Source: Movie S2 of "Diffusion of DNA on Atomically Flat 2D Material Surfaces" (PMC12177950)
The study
The authors put fluorescently labelled single-stranded DNA on atomically flat hexagonal boron nitride (hBN) flakes in buffer, film single molecules, and use tracking and computer simulations to study how DNA and surface interact. No cells are involved.

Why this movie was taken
It is one of four films (S1 to S4) of DNA of different lengths (7, 15, 35 and 100 nt) on hBN. By file order this is the 15 nt strand; the length is not printed in the frames, so this is not certain. Each strand carries the dye Cy3, so bright spots on the dark background are read as single DNA molecules, though some may be contaminants. Single panel, grey scale, wide-field epifluorescence with 532 nm excitation, at room temperature. Recording used 100 ms exposures; the movie has 255 frames and the printed clock runs from 00:00 to 00:50 (apparently min:s), so about 0.2 s per frame. Scale bar 10 µm.

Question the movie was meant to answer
How do individual DNA molecules of this length behave on the hBN surface over time?

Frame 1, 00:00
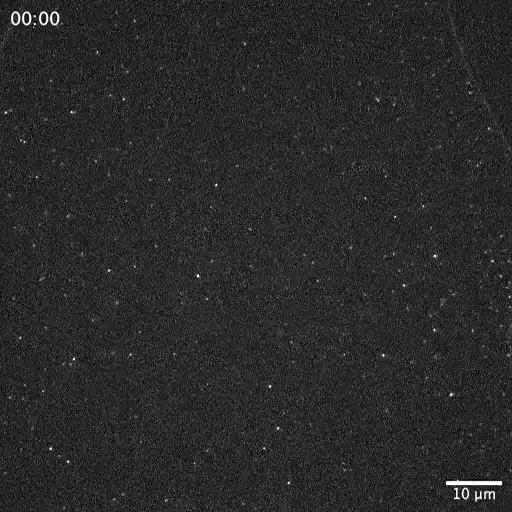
Short single strands of DNA, probably 15 nt and each carrying one Cy3, have adsorbed sparsely onto hBN, an atomically flat crystal in buffer. In simulations, bases lie flat on hBN and are held mainly by van der Waals contact, yet the strand still diffuses quickly along the surface (PMC6787186). Real hBN also carries defects that can bind DNA for a time (PMC13195644), so a strand could slide, pause or desorb. The film will test which of these happens, and for how long.

At the start, more than a hundred spots are already on the surface, mostly well separated, so each can in principle be followed alone. A free 15-mer in water would travel several micrometres during a 100 ms exposure and smear into the background, so the compact spots must be molecules held at, or slowed by, the surface. Some are sharp and bright, as expected of strands that barely moved during the exposure; others are dim and slightly spread, perhaps because they were moving, though weaker dye emission or defocus would look similar. The faint line near the upper right is probably the edge of the flake: DNA lies on one side of it and none beyond. One frame cannot separate mobile strands from pinned ones, or DNA from contaminants.

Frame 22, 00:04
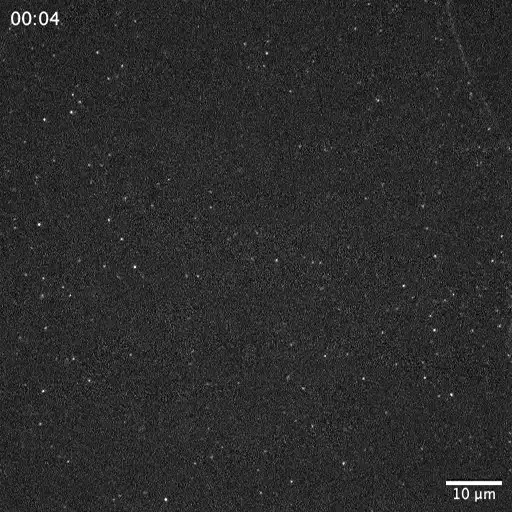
The DNA on the hBN already shows two behaviours: many strands stay pinned while others slide along the surface. The sliding is direct, because single strands can be followed from exposure to exposure. On the right side, one strand runs about 2 µm along a straight line in the first two seconds and then stays near its far end. In the left half, another glides about 1 µm along an oblique line by 00:02 and is most of the way back by 00:04. A reversal like this is what thermal diffusion along a one-dimensional path produces; flow would push strands one way. A step edge or narrow terrace probably confines them.

About forty sites are occupied at both 00:00 and 00:04, so a large fraction is held, perhaps at crystal defects, though stuck contaminants would look the same. One bright strand at the left weakens for under a second and then shines again almost in place, so a brief dark spell need not mean release. Much of the apparent turnover therefore probably comes from strands moving and Cy3 flickering, with arrivals from solution not required.

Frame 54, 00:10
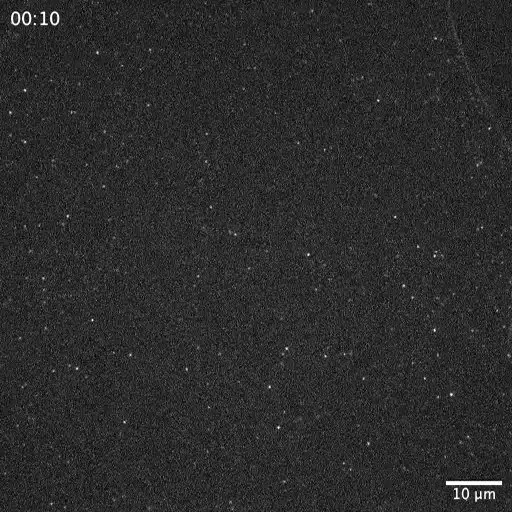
A sliding DNA strand is caught here. The left-half strand that had gone out and back along its oblique line continues past its starting point, slows, and by about 00:09 stops at one site and stays there. Sliding followed by sudden arrest is what a surface trap, probably a crystal defect, should do to a diffusing strand.

Other strands keep moving. Left of centre, one reverses near 00:04 and slides back more than 1 µm along a nearly horizontal line. Just right of and below centre, two strands wander on opposite sides of a held one, along the same oblique line. The right-side strand that had slid 2 µm drifts part of the way back. All keep to their own lines, so the surface is guiding them.

The bright strand at the left weakens from about 00:06, is dark for less than a second, and is bright again by 00:08 within about 0.3 µm. That favours Cy3 blinking, with perhaps a small shift, over desorption. More than thirty sites are occupied at both ends of the interval, including the sharp one near the flake edge.

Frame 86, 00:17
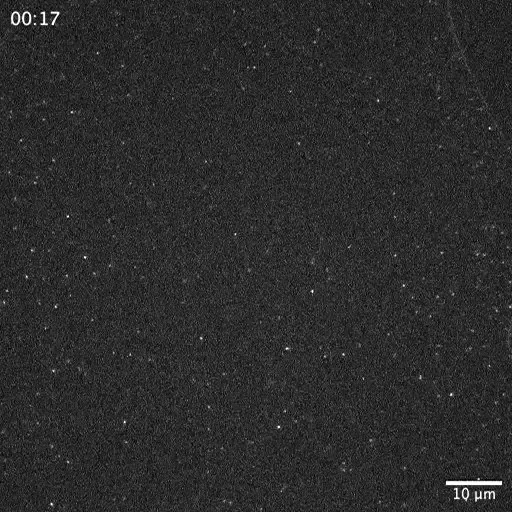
Sliding and trapping continue side by side on the hBN. On the right side, a dim DNA strand drifts more than 1 µm along a short line from about 00:13, stops by 00:17 and immediately looks brighter and sharper. A strand that stops spreads its light over fewer places during each exposure, so dim and blurred often means moving here, and bright and sharp means held.

Below the centre, one strand creeps leftward along a horizontal line by roughly 0.7 µm, its Cy3 flickering on the way. On the oblique line right of and below centre, a sliding strand approaches the held one at about 00:13 and then moves away again. At the lower right, a strand beside a long-held one shuttles over about half a micrometre, so short slides explain its changing position.

Not all motion is along lines. A strand to the right of the centre has been wandering over a patch about 3 µm across, and its signal at 00:17 lies inside this patch. It is probably confined to a small terrace or a group of traps. About forty sites stay occupied throughout.

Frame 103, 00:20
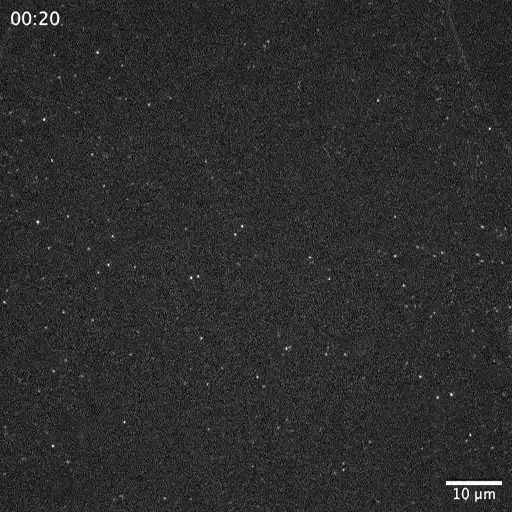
Traps catch a second sliding strand while another sets off. Near the centre, a dim, slightly spread DNA strand approaches a long-held neighbour over about 1.5 µm, then stops about 1.3 µm short of it by 00:19 and becomes bright and compact. The pair seen at 00:20 was therefore formed by surface diffusion; no landing from solution was needed. Below the centre, a strand next to a held one slides about 1.7 µm leftward while the held one stays put.

On the right side, the strand trapped by 00:17 remains bright in place through 00:20. Some 3 µm away, a site lights shortly after 00:17, stays lit for about two seconds and is dark at 00:20. It is tempting to read this as one complete capture and release, but the same site had already flashed several times before, so a blinking Cy3 on a held strand, or repeated recapture, fits better.

At the lower right, the weak strand beside a steady one shifts by a few tenths of a micrometre as it brightens, consistent with the short slides seen before. More than forty sites persist.

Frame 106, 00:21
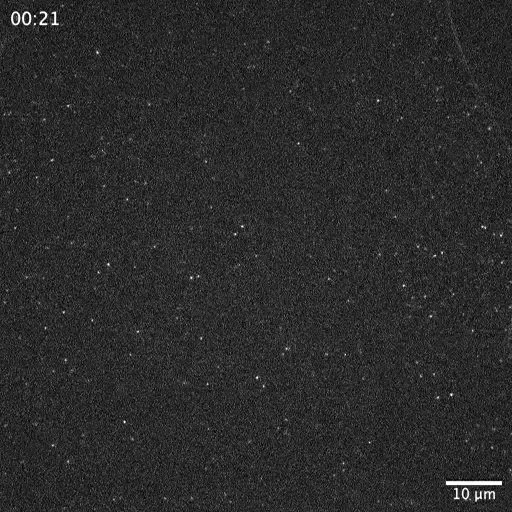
Over about 0.6 s the DNA mostly holds its positions: nearly seventy sites are occupied at both ends, including the close pair near the centre. This shows that strands usually change place over seconds, with only the fastest sliders shifting visibly between exposures.

Left of centre, a strand shines for three exposures and is dark in the fourth. It is one of the strands known to be sliding along a horizontal line, and a single dark exposure cannot separate blinking of Cy3 from loss. A brighter strand farther left weakens within one exposure and is dark in the last two. It had gone dark briefly before and come back, so bleaching or release is likely here but not certain.

On the right side, the strand that had been trapped since 00:17 drops to less than half its brightness in the last exposure and its signal shifts slightly. That is what the start of an escape along the surface would look like, though a dimmer dye state would too. Below the centre, the sliding strand keeps its new place about 1.7 µm from where it set off.

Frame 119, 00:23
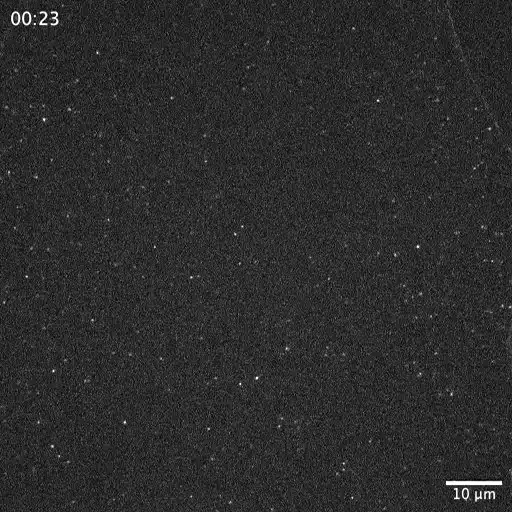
A trapped DNA strand gets free, explores and is caught again. On the right side, the strand held from 00:17 leaves its trap just after 00:21, moves dimly to about 1 µm away along its short line, and by 00:23 is back at the same site, bright and sharp. The dim signal bridges the two bright stays, so this is probably one strand diffusing on the surface: the trap holds it for seconds, not permanently, and release need not mean return to solution.

Left of centre, another strand slides more than 1 µm along its horizontal line. Below the centre, the strand that set off earlier moves about 1 µm further. Beside a steady neighbour there, one strand is lit, dark, lit and dark again without moving, which fits blinking of Cy3.

The long-held lower-right strand loses about a third of its brightness in place, so its emission can change without release. The central pair and about forty other sites stay occupied, including the sharp one near the flake edge. Opposite fates within a few micrometres point to single-molecule events, with no change in focus needed.

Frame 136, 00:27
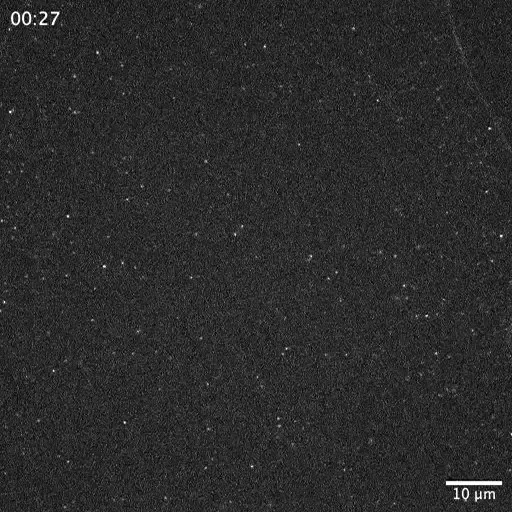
The DNA shows here how blinking can pass for arrival or hopping. Below the centre, two bright signals lie about 2 µm apart. One belongs to the strand that has been creeping along its horizontal line since the start; its Cy3 blinks, so when it shines by 00:24 it is relighting and not landing. The other, lit since about 00:20, drops to less than half its brightness at 00:26 while the first stays bright. Since both were lit together, no hop between them is needed.

At the lower right, the strand that held one site strongly from the start, and had begun to weaken, is dark from about 00:25. Because it fades in place with no sign of sliding away, bleaching is more likely than escape, and a multi-dye particle is possible. Farther up on the right side, a strand held for many seconds starts to slide leftward, covering nearly 1 µm by 00:27.

The recaptured right-side strand stays in its trap but weakens from 00:26. On the same side, a site along the rough row keeps flashing in place, probably a held strand blinking. Nearly forty sites persist, including the central pair.

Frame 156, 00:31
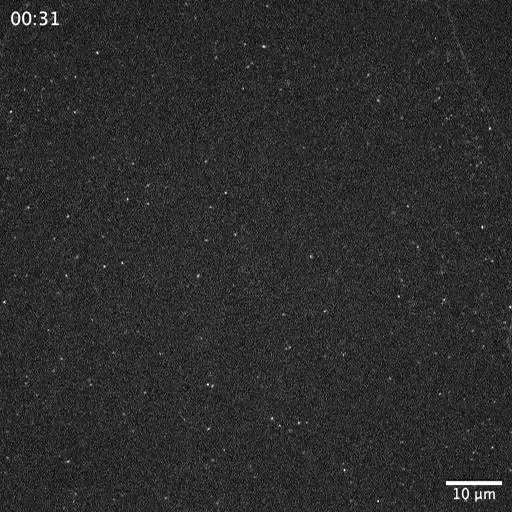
A sliding DNA strand reaches a trap, and another leaves one. Below the centre, the strand that had paused along its line runs about 1.7 µm further left between 00:28 and 00:31 and then stops. The movement is seen in successive exposures beside an anchored neighbour that does not shift, so stage drift is excluded and a separate landing is unnecessary.

Near the centre, the left member of the close pair weakens at about 00:29, spreads and leaves its site after roughly nine seconds, while its partner stays. The smeared signal beside the empty site is what an escaping strand should give. Near the upper left, a strand moves more than 1 µm along its oblique line.

On the right side, the strand that had been captured twice goes dark just after 00:27 and is not seen again in this interval. Release, fast escape or bleaching of Cy3 would each fit; a lit neighbour several micrometres away was already there and is not its destination.

About thirty-five sites stay occupied from 00:27 to 00:31, so traps still hold much of the population.

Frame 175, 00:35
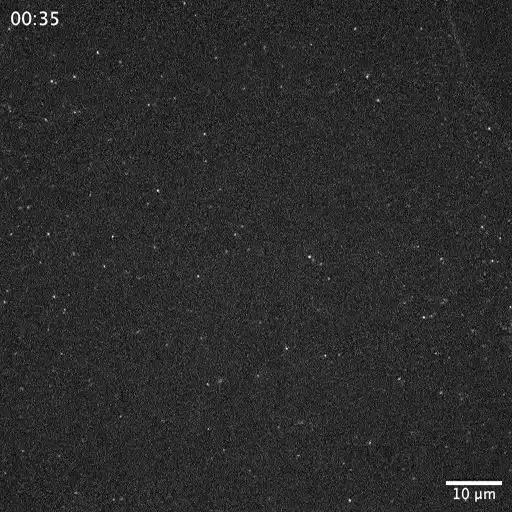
The DNA alternates between pausing and sliding within a few seconds. At the left, below centre, one strand pauses bright and compact from about 00:31 to 00:33, then slides about 2 µm in less than two seconds and stops at a site that already gave a faint signal. It dims and blurs while moving and sharpens when it stops. The site had held signal for many seconds before, so it is probably a trap that catches strands repeatedly.

On the long oblique line right of and below centre, a strand that had rested for several seconds slides back more than 3 µm toward a held one. Left of centre, another covers about 1.6 µm along its horizontal line, and below and right of centre one drifts nearly 1 µm. These runs differ in direction and timing, so thermal diffusion along separate paths explains them better than flow.

At the lower right, the strand that shuttled earlier now keeps one place and brightens, as a strand does when it settles. Neighbouring strands a few micrometres apart keep independent residence times, and over thirty sites stay occupied.

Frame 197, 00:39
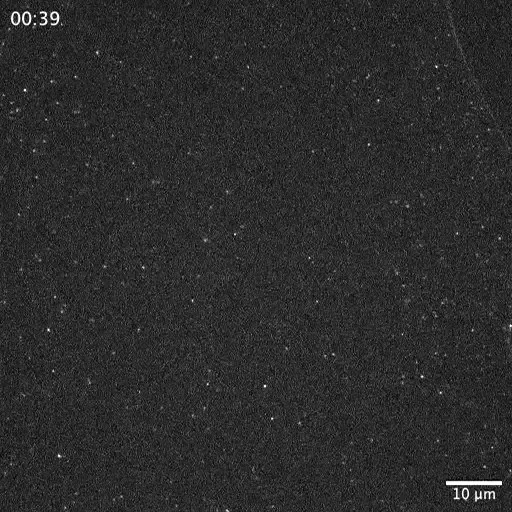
Long holds and long slides occur together. Near the upper left, a strand lights at about 00:35 and shines strongly at one site through 00:39; at the lower left, another stays at full brightness throughout. These sites probably grip DNA firmly, though a contaminant or a Cy3 returning to emission would look alike. Below the centre, the strand that slid into a trap at 00:31 is still there.

On the long oblique line right of and below centre, the strand that had come back toward a held one turns round and slides more than 3 µm the other way. Below and right of centre, a strand continues along its horizontal line to the far end of its range. Above and left of the centre, one moves back and forth by about half a micrometre, then runs downward along an oblique path, never straying far from it. Guided motion like this suggests step edges or narrow terraces, which this film does not image directly.

More than thirty sites carry signal at both 00:35 and 00:39, so the number of strands on the surface has changed little here.

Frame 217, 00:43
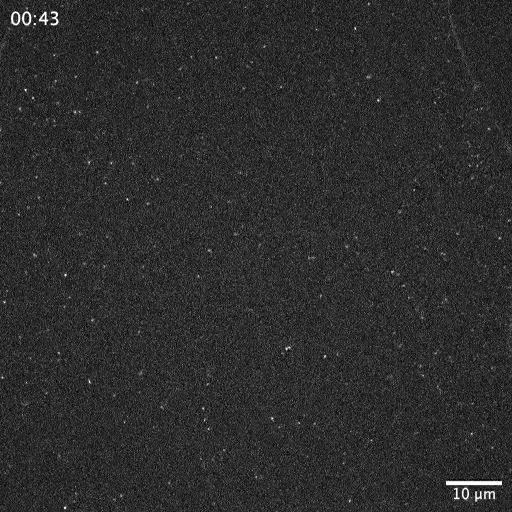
The DNA keeps travelling along a guide on the hBN. On the long oblique line right of and below centre, one strand slides about 3 µm further away from the held strands, in the same direction as in the previous seconds but with small reversals. Below and right of centre, the strand on its horizontal line turns round and starts back.

On the right side, a blurred signal wanders over 1 to 2 µm and then, by 00:41, becomes a bright spot at one site that persists to 00:43. Capture of a diffusing strand explains this best. Fainter neighbours nearby also shift between exposures, so the diagonal they form is partly made of moving strands.

Other signals end. Below the centre, the strand that had crept along its line since the start goes dark at about 00:41, by bleaching of Cy3, release or escape. At the lower left, the long-held strand falls to about half its brightness near 00:41 and keeps that level for a time; two dyes at one site, or one dye in a dimmer state, would both fit. Nearly fifty sites still persist.

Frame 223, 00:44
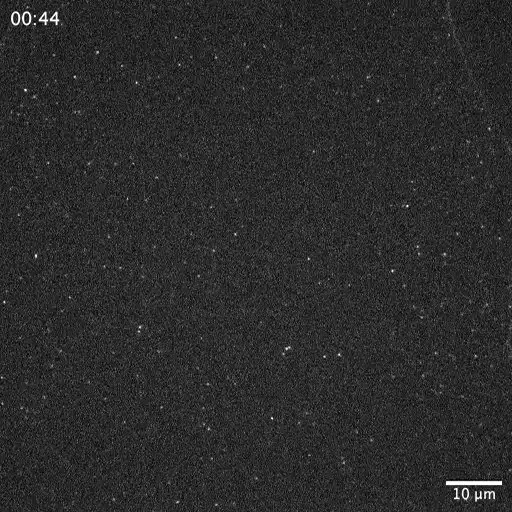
A long-trapped DNA strand appears to break free. In the left half, the strand that slid into a site near 00:09 has stayed there for about 34 seconds. Late in 00:43 its spot weakens and spreads, then a signal appears beside the site, first about 0.7 µm and then up to about 1 µm away, while the site itself goes dark. This fits escape along the surface from a deep but finite trap; a passing strand together with bleaching is less likely. So one path can carry a strand, stop it for half a minute and release it again.

On the long oblique line, the travelling strand moves nearly another micrometre. On the right side, the newly caught strand dims and shifts slightly just after 00:43 and is bright in place again by 00:44, as expected of a brief escape and return or a blink.

The lower-left strand, already at half brightness, goes dark at 00:43. At the right edge of the view, one unusually bright spot lasts two exposures and is gone, perhaps a contaminant or several-dye aggregate in brief contact. More than forty sites stay occupied.

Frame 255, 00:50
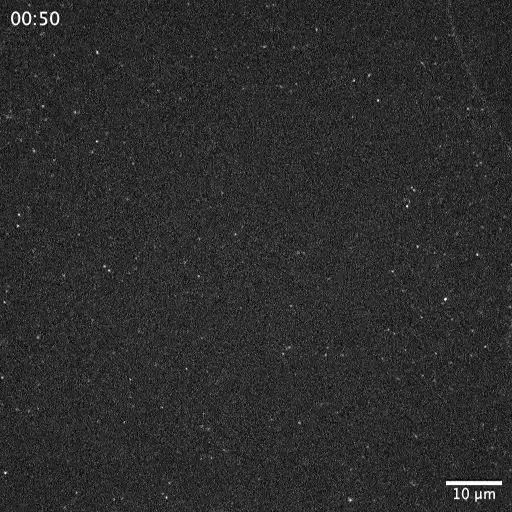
The DNA is still sliding and being trapped when the film ends. On the long oblique line right of and below centre, the travelling strand runs almost 4 µm more and stops near 00:49. Since about 00:35 it has covered roughly 10 µm along one guide. At the opposite end of the same line, signal held at one site for more than 20 seconds leaves it just after 00:44, moves slightly one way and then about 2 µm the other, where two separate strands are seen. They had probably shared or neighboured one trap, and this release happens without desorption.

Below and right of centre, another strand continues back along its horizontal line, still on the path it has followed since the start. Near the upper left, the strongly held strand goes dark at 00:49 after about 13 seconds in place, by bleaching, release or fast escape.

Over thirty sites are lit at both 00:44 and 00:50. Averaged over several seconds, however, clear spots are about a fifth fewer than at the start, so supply no longer fully balances bleaching and loss.

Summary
Short DNA strands, probably 15 nt, stay adsorbed on the hBN surface and alternate between sliding along it and being held at fixed sites. In simulations, strands are held on hBN mainly by van der Waals contact yet diffuse fast (PMC6787186), and real crystals carry defects that bind DNA for a time (PMC13195644). At 00:00 over a hundred spots were already present. By 00:04 single strands had slid 1 to 2 µm along straight lines, back and forth, while about forty sites stayed occupied. One slider was caught near 00:09 and held until 00:43, when it appeared to escape. Another stopped in a trap by 00:17, left after 00:21, wandered dimly about 1 µm and was back by 00:23. From 00:35 to 00:49 one strand travelled roughly 10 µm along a single line. Most new signals appeared close to where signal had been seen within the last five seconds, so movement and flickering Cy3 explain most apparent turnover and arrivals from solution are probably rare. Clear spots fell by about a fifth over the film.

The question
The movie answers this well for what strands do. They diffuse along the surface, often guided along lines or confined to patches a few micrometres wide, with arrests lasting from under a second to tens of seconds. Strands that could be followed while moving spread at roughly 0.08 µm²/s, a rough value that misses the fastest and dimmest. The same measurement gives about 0.10 and 0.04 µm²/s in the films assigned to 7 and 35 nt, which supports the 15 nt assignment. The authors state that simulated diffusion on perfect hBN (228 µm²/s for 15 nt) is a thousand to ten thousand times faster than measured; traps, steps and arrests like those seen here would slow strands. Blinking and bleaching still hide true binding times: the strand dark at 00:21 was lit again one exposure later, and the apparent visit from 00:17 to 00:19 was one of many flashes at that site.

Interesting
1. Two upper sites, one left and one right of centre, are lit in all five frames shown here and essentially never go dark. Both lie on the flake. They could be strong traps, contaminants or light-emitting hBN surface defects, which are known from other work (PMC10533396). Persistence is certain, identity is not. Filming the same flake before adding DNA, and then with unlabelled DNA, would separate these.

2. Many strands keep to straight paths, and the directions of these paths tend to cluster about 60° apart, as hBN crystal axes would. The visible faint line, by contrast, is probably the flake edge. Step edges or narrow terraces are the likely guides; my confidence is moderate, because no topography is shown. Atomic force microscopy of the same area, overlaid with the tracks, would test it.

3. Several strands are dim and blurred while moving and up to three times brighter when they stop, as on the right side around 00:17 and 00:23. Motion during the exposure probably explains much of this, but Cy3 could also brighten on contact with a trap. Shorter exposures would distinguish these. The lower-right strand that faded in place and was dark by 00:25 is different: bleaching is more likely there.

